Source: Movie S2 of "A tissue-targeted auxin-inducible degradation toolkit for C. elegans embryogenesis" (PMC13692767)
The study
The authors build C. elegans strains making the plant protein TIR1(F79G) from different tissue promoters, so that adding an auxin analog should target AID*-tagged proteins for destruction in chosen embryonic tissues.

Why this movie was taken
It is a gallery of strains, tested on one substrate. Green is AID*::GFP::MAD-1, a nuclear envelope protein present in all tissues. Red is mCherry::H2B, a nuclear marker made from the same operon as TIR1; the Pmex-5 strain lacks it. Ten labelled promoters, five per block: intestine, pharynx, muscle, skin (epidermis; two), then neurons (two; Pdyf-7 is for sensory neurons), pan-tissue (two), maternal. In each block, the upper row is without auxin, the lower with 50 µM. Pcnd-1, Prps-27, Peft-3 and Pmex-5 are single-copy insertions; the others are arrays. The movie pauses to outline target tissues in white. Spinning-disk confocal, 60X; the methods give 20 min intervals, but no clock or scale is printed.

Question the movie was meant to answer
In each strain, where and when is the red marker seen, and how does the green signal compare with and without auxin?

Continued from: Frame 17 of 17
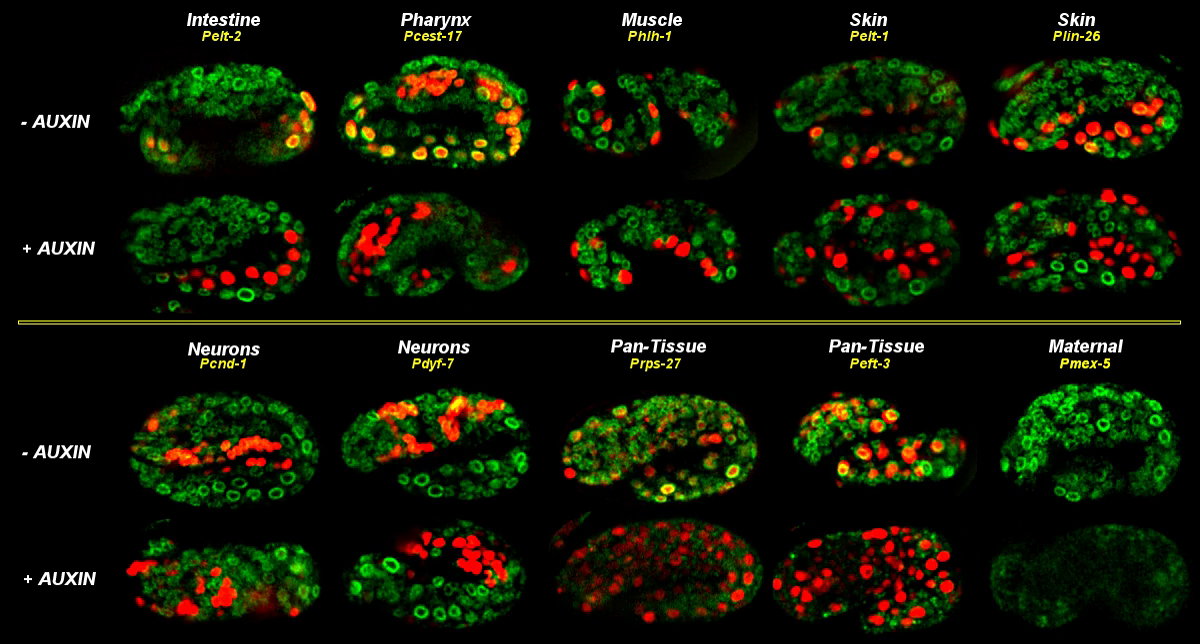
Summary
Tissue promoters drive TIR1(F79G) and mCherry::H2B from one operon. With the auxin analog, TIR1 should direct AID*-tagged MAD-1 to the proteasome. Ovoid embryos develop to about 1.5- to 2-fold over about 3 h 40 min, if running frames are 20 min apart and the held frames 5–10 count as one moment.

At frame 1, gut, muscle, Pelt-1 skin, Pcnd-1 and Prps-27 nuclei already carry H2B, and Pdyf-7 only traces. Pcest-17 and untreated Plin-26 strengthen by frame 3 (about 40 min), and Pdyf-7 is clear by frame 4 (about 60 min). H2B then persists as organs bend (frames 11–14) and embryos fold and turn (15–17).

Without auxin, most marked nuclei keep MAD-1. With auxin, strongly marked nuclei are ringless while unmarked neighbours stay ringed, so degradation is cell-restricted and lasting. Treated embryos keep bending, including Pmex-5, whose faint outline forms a deep cleft by frame 14, so MAD-1 loss did not visibly block early morphogenesis. Pmex-5's final length could not be judged.

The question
The movie answers this partly: clearly for where, approximately for when. H2B marks the named tissues (frame 5), but Pcest-17 also marks posterior, probably gut, cells (frames 13–17), and Pcnd-1 and Pdyf-7 extend beyond their outlines. Peft-3 H2B is scarcely visible at frame 1, scattered at frame 5 and widespread by frame 13.

With auxin, MAD-1 is absent from strongly marked nuclei from first detection. It is lost nearly everywhere in Peft-3, and Prps-27 is cleared to the same ringless haze as Pmex-5. Pmex-5 has no H2B to time.

Without auxin, MAD-1 in marked Pelt-1, Phlh-1 and Pcnd-1 nuclei is often about half to four-fifths of unmarked nuclei in frames 15–17. Auxin-independent loss, known for TIR1 elsewhere (PMC7252403), or differences between cell types could explain this.

Each condition is one embryo, in limited focal planes, apparently after auxin had already acted, so onset and degradation rate are not measured.

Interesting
1. A pair of nuclei keeps bright MAD-1 in treated Peft-3 (both visible in frames 1–5 and 16, one in 11–15), and untreated nuclei likewise lack H2B (one at 13, a pair at 17). They are probably Z2/Z3, where transcription is known to be restrained (PMC3146070) and *eft-3* TIR1 lines are called pan-somatic (PMC8335552). Treated Pmex-5 and Prps-27 show no such survivors, as expected if their TIR1 reaches the germline. I am fairly confident of escape, less of identity. Test: add a P-granule marker and image full stacks.

2. Treated Peft-3 is almost ringless at frame 1, before clear H2B, and a Pdyf-7 patch behaves likewise, whereas Pcnd-1 nuclei with brighter H2B keep rings (3). H2B may therefore be a poor gauge of TIR1, through slow mCherry maturation or different expression histories. Maternal TIR1 is a less likely cause in Peft-3, since it should also have cleared the spared pair. The mismatch is clear, its cause uncertain. Test: tag TIR1 directly, time auxin addition, and compare maternal with paternal transgene inheritance.

3. A posterior Pcest-17 file carries H2B (13–17), and matching treated nuclei lack rings. This suggests functional gut expression, from the promoter itself or the array. I am confident of expression beyond the pharynx, moderately of gut identity. Test: use an ELT-2 marker and a single-copy insertion.

